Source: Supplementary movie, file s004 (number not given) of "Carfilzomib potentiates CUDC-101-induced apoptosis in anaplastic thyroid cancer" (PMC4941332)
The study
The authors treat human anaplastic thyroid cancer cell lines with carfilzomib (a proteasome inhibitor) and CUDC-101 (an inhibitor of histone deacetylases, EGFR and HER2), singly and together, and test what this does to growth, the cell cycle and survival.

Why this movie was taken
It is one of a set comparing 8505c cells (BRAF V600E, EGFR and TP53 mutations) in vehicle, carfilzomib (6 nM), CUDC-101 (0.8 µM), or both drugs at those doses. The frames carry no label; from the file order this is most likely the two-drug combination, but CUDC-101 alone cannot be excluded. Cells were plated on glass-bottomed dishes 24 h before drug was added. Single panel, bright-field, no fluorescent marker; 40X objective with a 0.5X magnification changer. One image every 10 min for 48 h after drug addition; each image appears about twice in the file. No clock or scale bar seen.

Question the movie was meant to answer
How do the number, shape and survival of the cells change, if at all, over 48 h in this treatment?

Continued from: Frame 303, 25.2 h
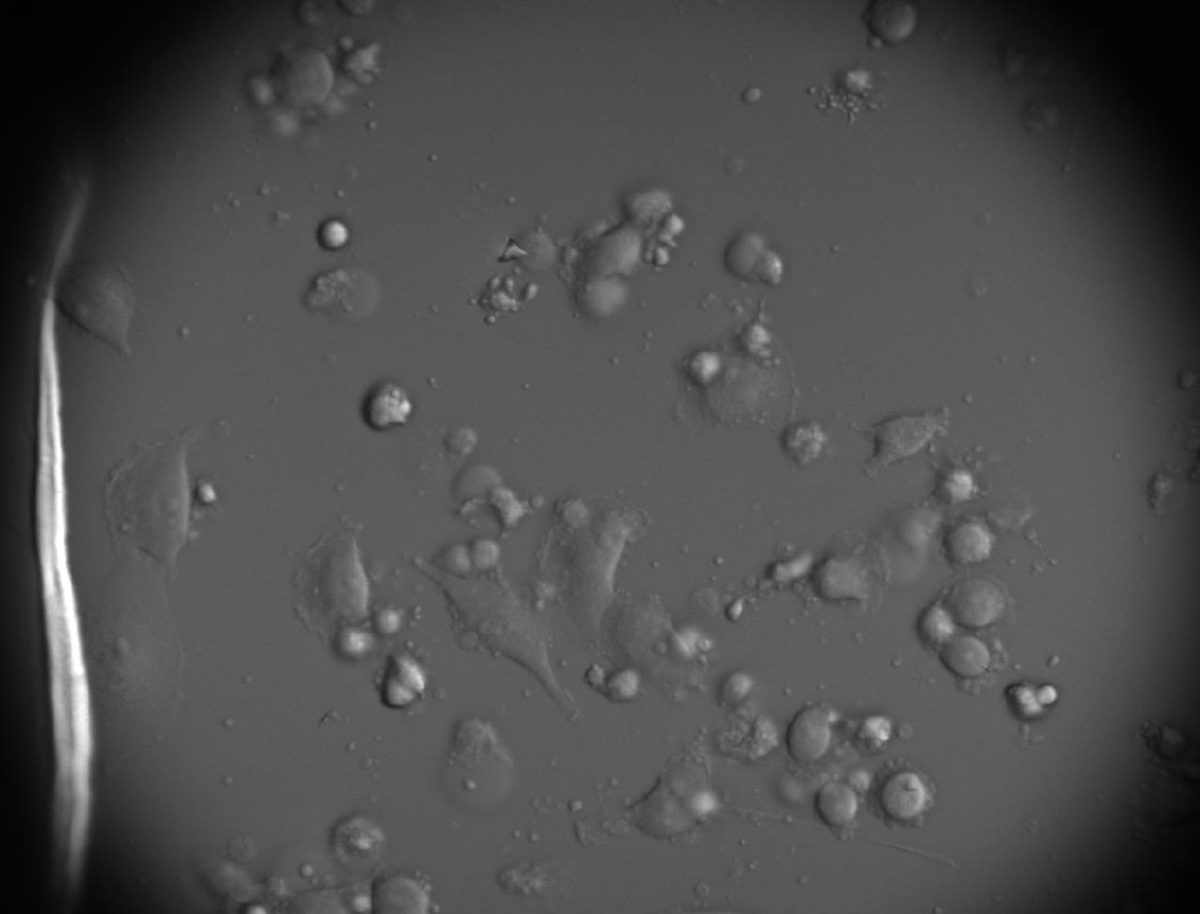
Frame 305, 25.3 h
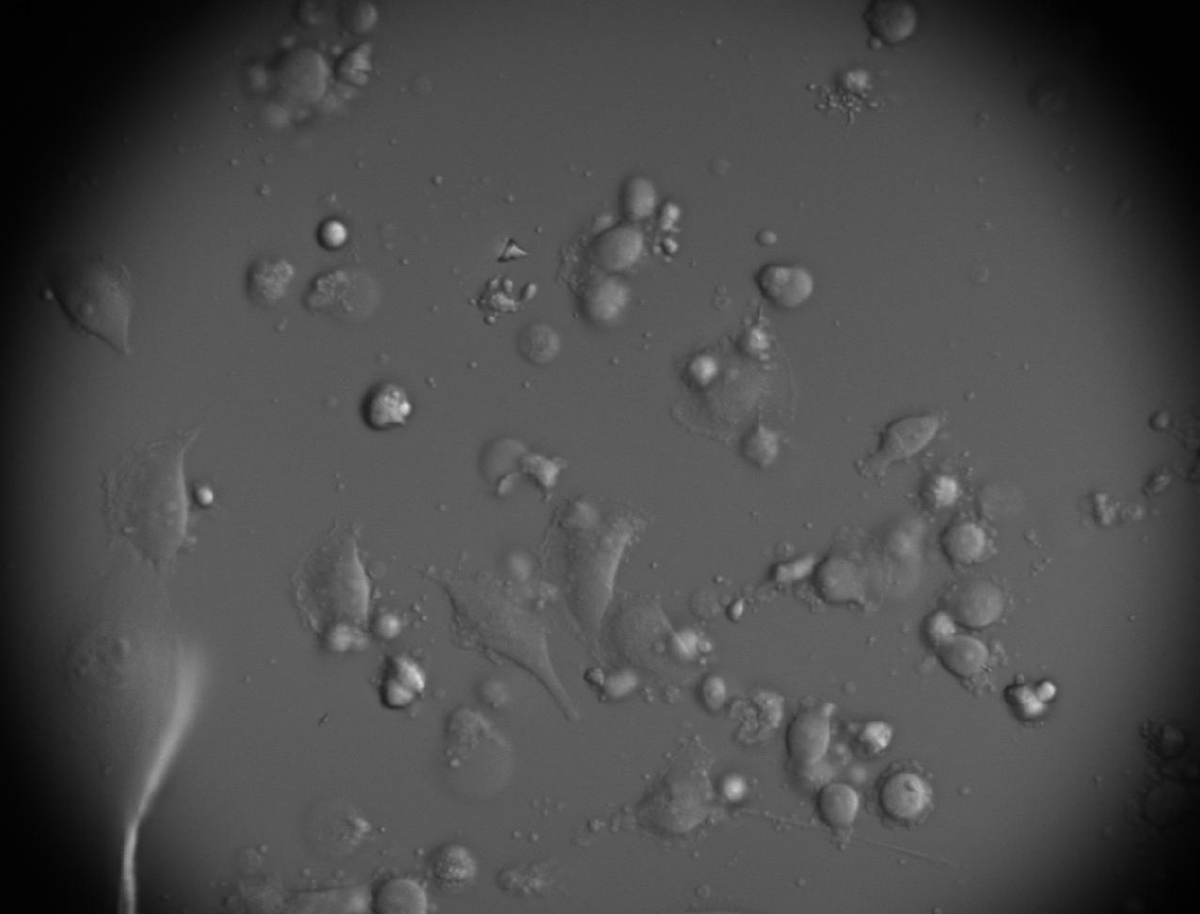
Over these 10-20 minutes the survivors hold on while the dead material loosens; I see no new abrupt collapse. The left crescent-shaped cell and the broad-fronted cell nearer the centre keep ruffled margins and taut rears, and the long central spindle stays spread, so actin, adhesions and contractility still work in these cells. The thin left-edge disc still shows a nucleus with nucleoli, again arguing against rupture.

The small cell above the right-hand group narrows into a slender body with a drawn-out tail, without blebbing. It is probably pulling in its edges or starting to migrate, although contraction before death cannot be excluded.

Many rounded bodies are no longer anchored. The touching pair beside the central spindle is gone by 25.3 h, supporting the earlier view that it was not a division. Another rounded body now lies against the central disc-shaped cell, while a blistered corpse drifts in at the lower left. The large moving strand is a loose fibre, not a cell process. I see no clear division.

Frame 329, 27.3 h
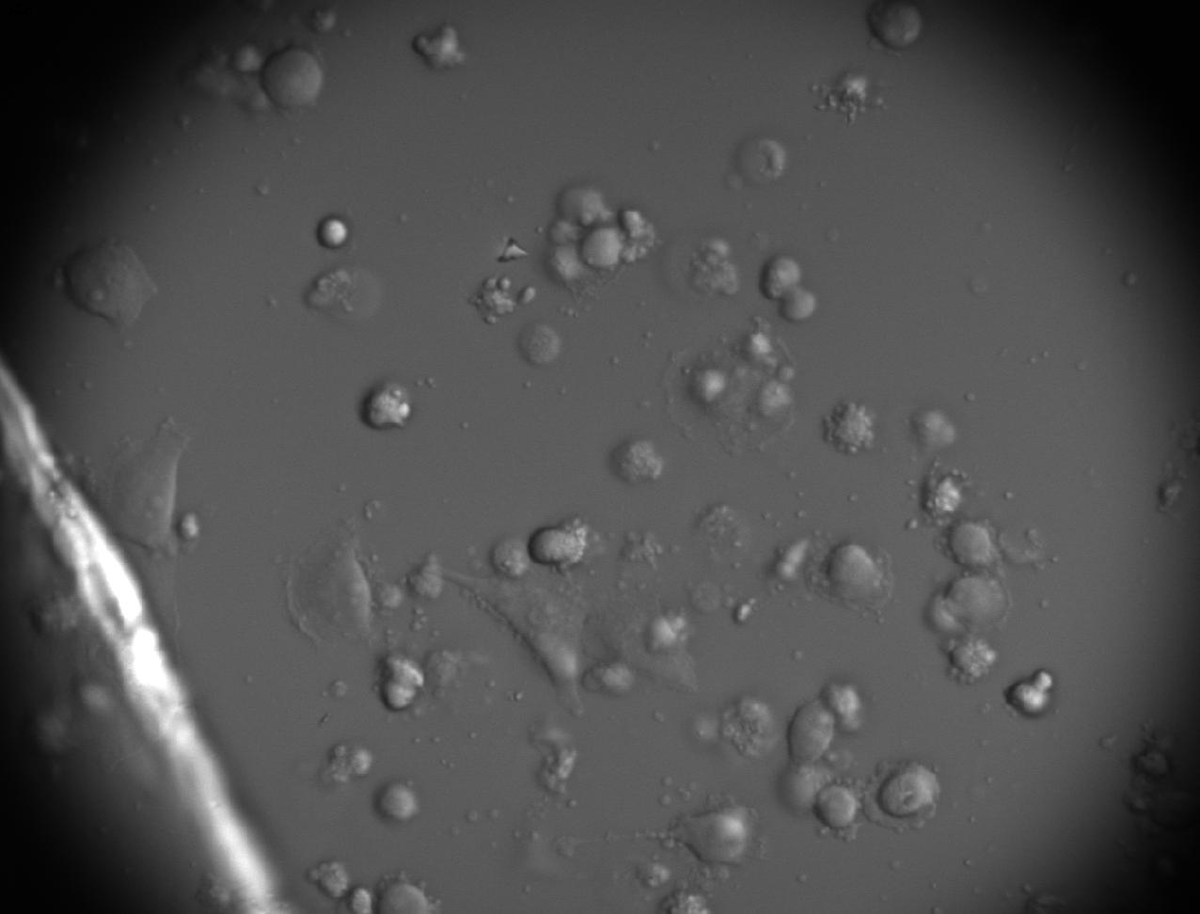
Survivors are diverging: some spread cells still collapse, while others strengthen their attachment. The slender cell above the right-hand group settles an earlier ambiguity. It pulled in its tail and rounded by 26.3 h, stayed smooth to about 27.0 h, then was a blebbed mass by 27.3 h, so its narrowing led to apoptosis-like death rather than migration. The polarised cell beside the long central spindle was still elongated at 26.0 h, contracted by 26.3 h and was blebbed by 26.7 h; its apparently working cytoskeleton did not predict survival.

The central spindle shortened its long tail but remains a flat triangle with a taut edge. The two crescent-shaped cells on the left keep broad margins, and the tailed cell above them respread as a polygon, so adhesion and actin remodelling persist there. The thin left-edge disc kept its boundary until the fibre covered it.

A lower attached cell has contracted into a teardrop without obvious blebbing. I see no convincing division; the separating doublet in the upper right was already a loose, tumbling pair.

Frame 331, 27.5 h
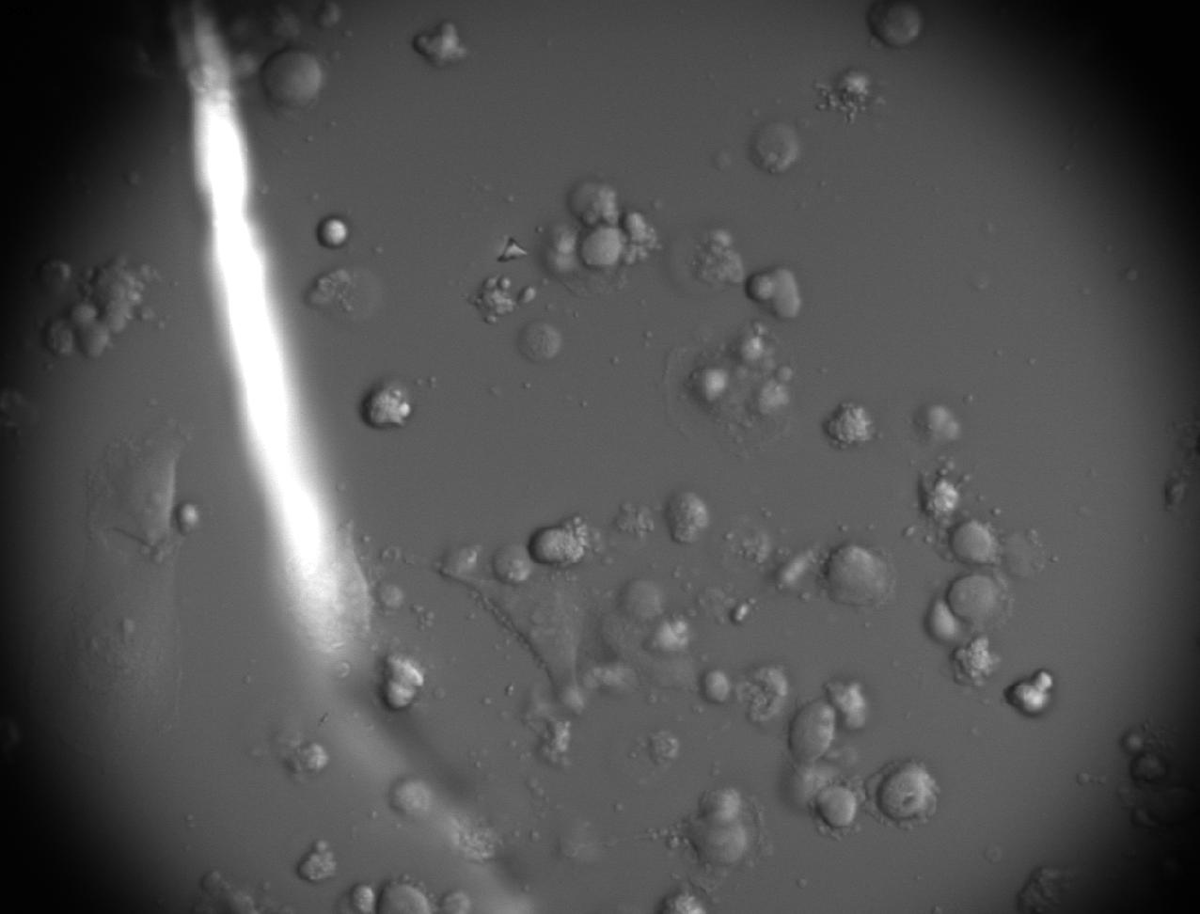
Apoptosis-like collapse now reaches the polygonal cell near the left edge, which had respread only recently. It was flat at 27.3 h, pulled in its margins to become a compact lump by 27.4 h, and was a grape-like mass of blebs by 27.5 h; some of the rounder bodies beside it may have drifted in. Contraction came first and blebbing about 5 min later, as expected if actomyosin tightens, adhesions give way and membrane then bulges off the cortex. My last note took its respreading as a sign of stronger attachment, but that recovery was brief.

The thin left-edge disc, uncovered again, keeps its straight margin, and the crescent-shaped cell above it still has a ruffled front and taut rear. The second crescent-shaped cell, nearer the central spindle, was still spread at 27.4 h but is hidden by the fibre at 27.5 h. The central spindle stays spread. The lower teardrop cell now looks two-lobed, either from a large bleb or from a loose body resting on it. That is not convincing division, since no mitotic sequence preceded it.

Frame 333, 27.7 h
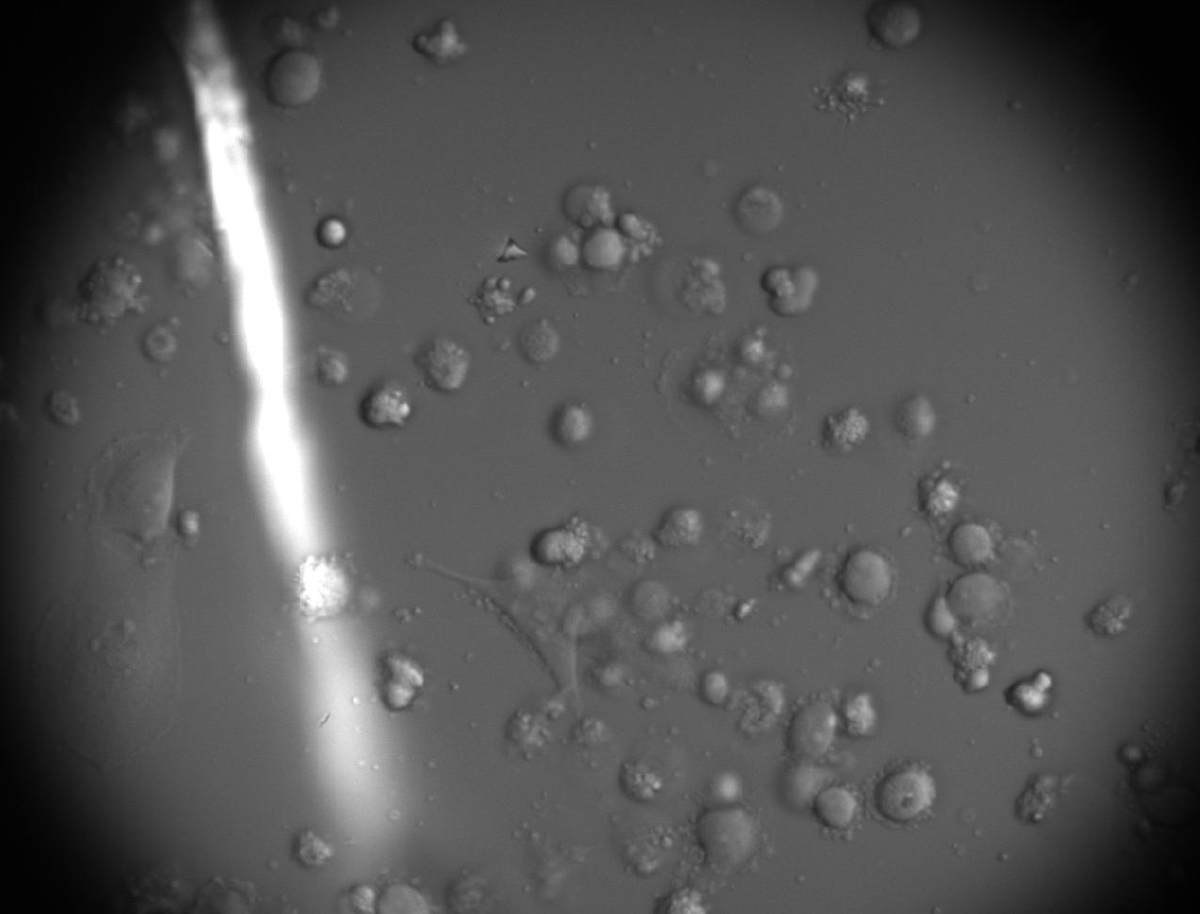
Two deaths are now in view. The second crescent-shaped cell, between the left-edge crescent and the central spindle, collapsed while the fibre passed over it: it was a broad, ruffled, polarised cell at 27.4 h and a compact, blebbed ball when uncovered at about 27.6 h. A taut rear and broad front thus again failed to predict survival. The polygonal cell's death, meanwhile, moves from active blebbing to a compact corpse. Its grape-like mass tightens into one granular, rounded body by 27.7 h, while most of the smoother spheres beside it move off, so those were probably loose bodies, not its own blebs. Compaction after blebbing fits the shrinkage of late apoptosis, although no caspase marker confirms it.

The crescent-shaped cell near the left edge and the thin disc below it keep their margins, and the central spindle still holds its taut concave edge and a long process, so adhesion and cortical tension persist there.

In the lower teardrop cell, the upper lobe now sits farther from the main body, favouring a loose body resting on it over a large bleb. Several other granular spheres on previously empty substrate arrived already rounded, so they are drifting dead or dying cells. Loose bodies now make a simple count a poor measure of survival.

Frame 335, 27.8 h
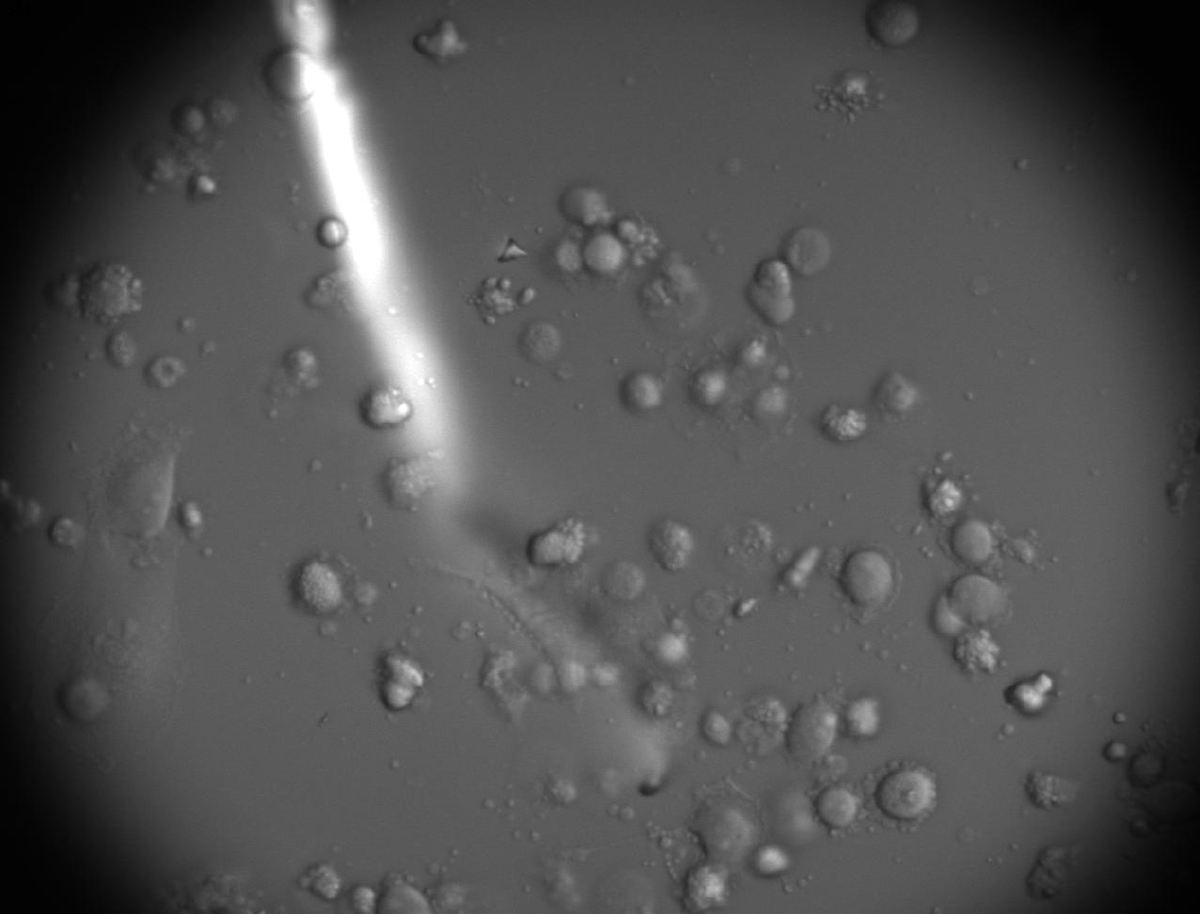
No attached cell clearly begins to die over these 10 minutes; the main change is that cells already dead separate into anchored and loose corpses. The compact remains of the polygonal cell stay where that cell died, as do the blebbed body near the small sphere and several fringed spheres on the right, so residual adhesions or retraction fibres probably still hold them. Other granular bodies in the centre travel several cell widths without changing shape, which fits passive drift in the medium rather than crawling.

The crescent-shaped cell near the left edge keeps its taut rear, suggesting that its adhesions still bear tension. The thin disc below it persists, although its lower margin is no longer clear beneath the fibre's haze and a newly arrived sphere. The central spindle's long process and concave edge are still traceable, but the fibre and loose bodies now obscure its far end, so retraction there cannot be judged. I see no division.

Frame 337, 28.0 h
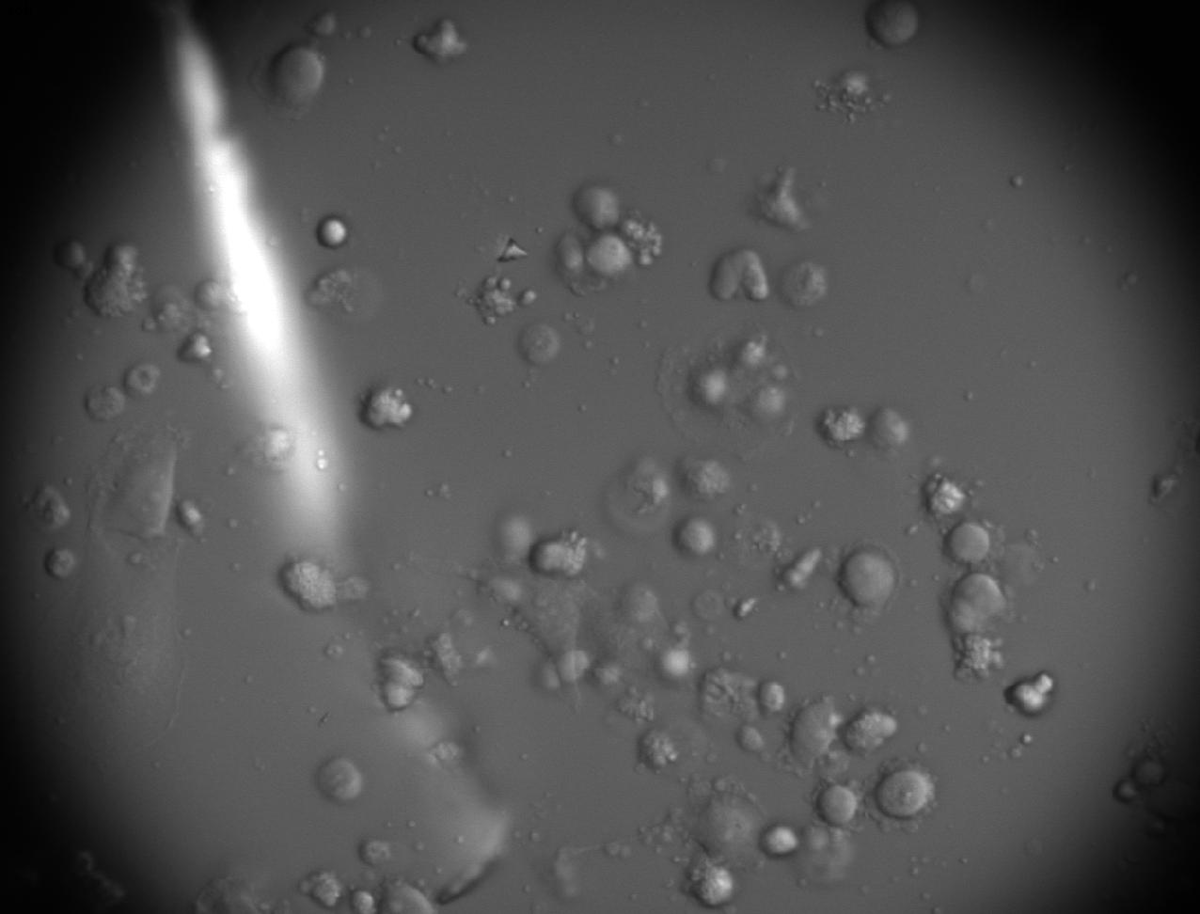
The few attached survivors keep their shape over these 10-20 minutes, while corpses keep drifting and some show late-stage swelling. As the fibre moves off, the central spindle is still a flat triangle with a long process, so its adhesions and cortical tension have held. The crescent-shaped cell near the left edge keeps its taut rear. The thin disc below it again shows a lower margin, and the sphere that lay there has gone; its blurred edge at 27.8 h was probably obscured, not retracting.

The granular corpse near the small sphere still carries a pale blister, and a similar blistered body drifts down through the centre. Their membranes have probably detached from the cortex and filled with fluid, as in secondary necrosis, though no dye tests membrane integrity.

In the upper right, the two-lobed body turns into a cleft, heart-like outline within 20 minutes. Tumbling or deformation of a loose dying cell is likelier than cytokinesis. I see no convincing division or new collapse.

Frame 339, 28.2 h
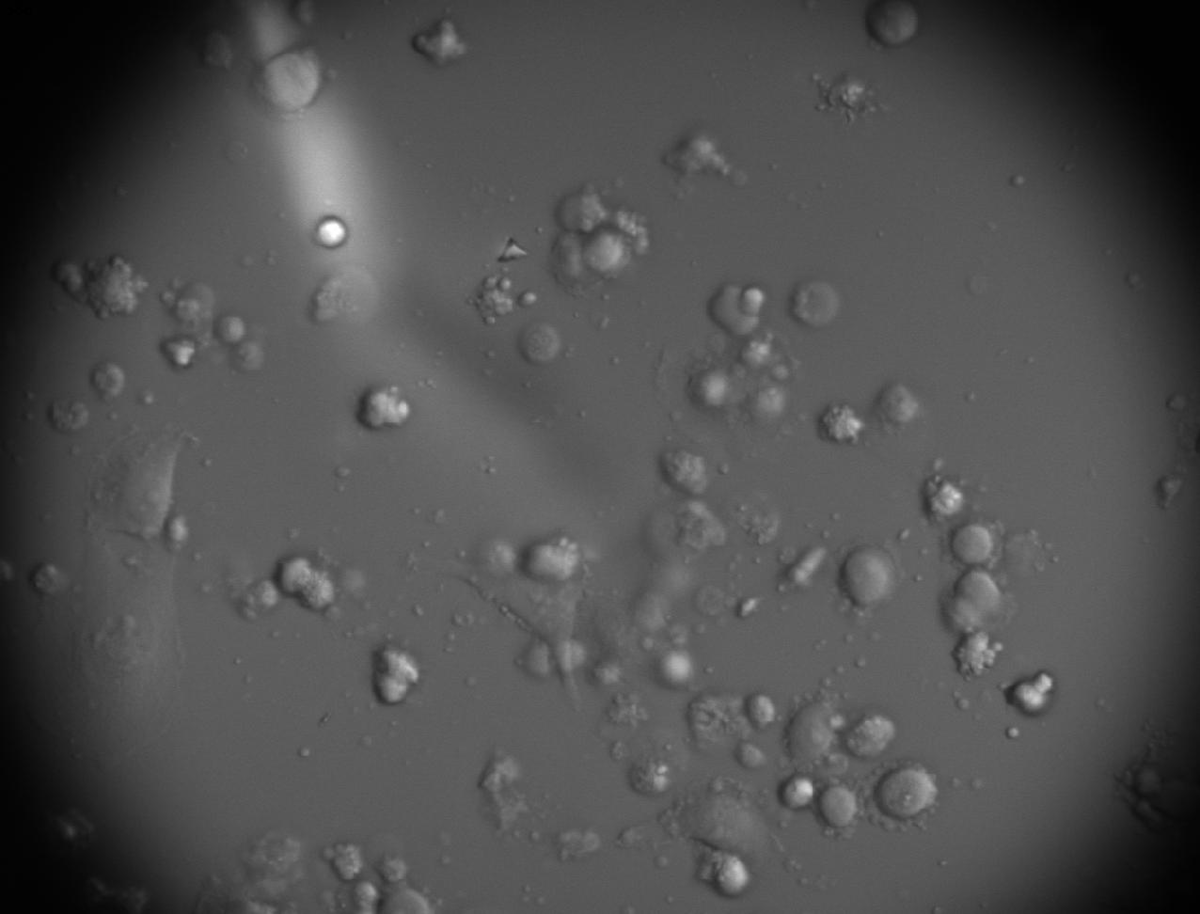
The few attached survivors again hold, with no new collapse over these 10-20 minutes. With the fibre off the central spindle, its long process, concave edge and short lower tail are all traceable, so its earlier blurring was optical and its adhesions still bear tension. The crescent-shaped cell near the left edge keeps a taut rear ending in a drawn-out tip, and the thin disc below it still shows nucleoli, again arguing against rupture. A lower cell now shows a thin margin and tapered process beneath loose bodies; it may be attached, though earlier overlap prevents calling this respreading.

The heart-like body lost its cleft by 28.1 h and became a rounded body with a small bright lobe while drifting, which strengthens tumbling over cytokinesis. The blister on the granular corpse shifted across it rather than growing, probably because the corpse turned or its membrane deformed. I see no division.

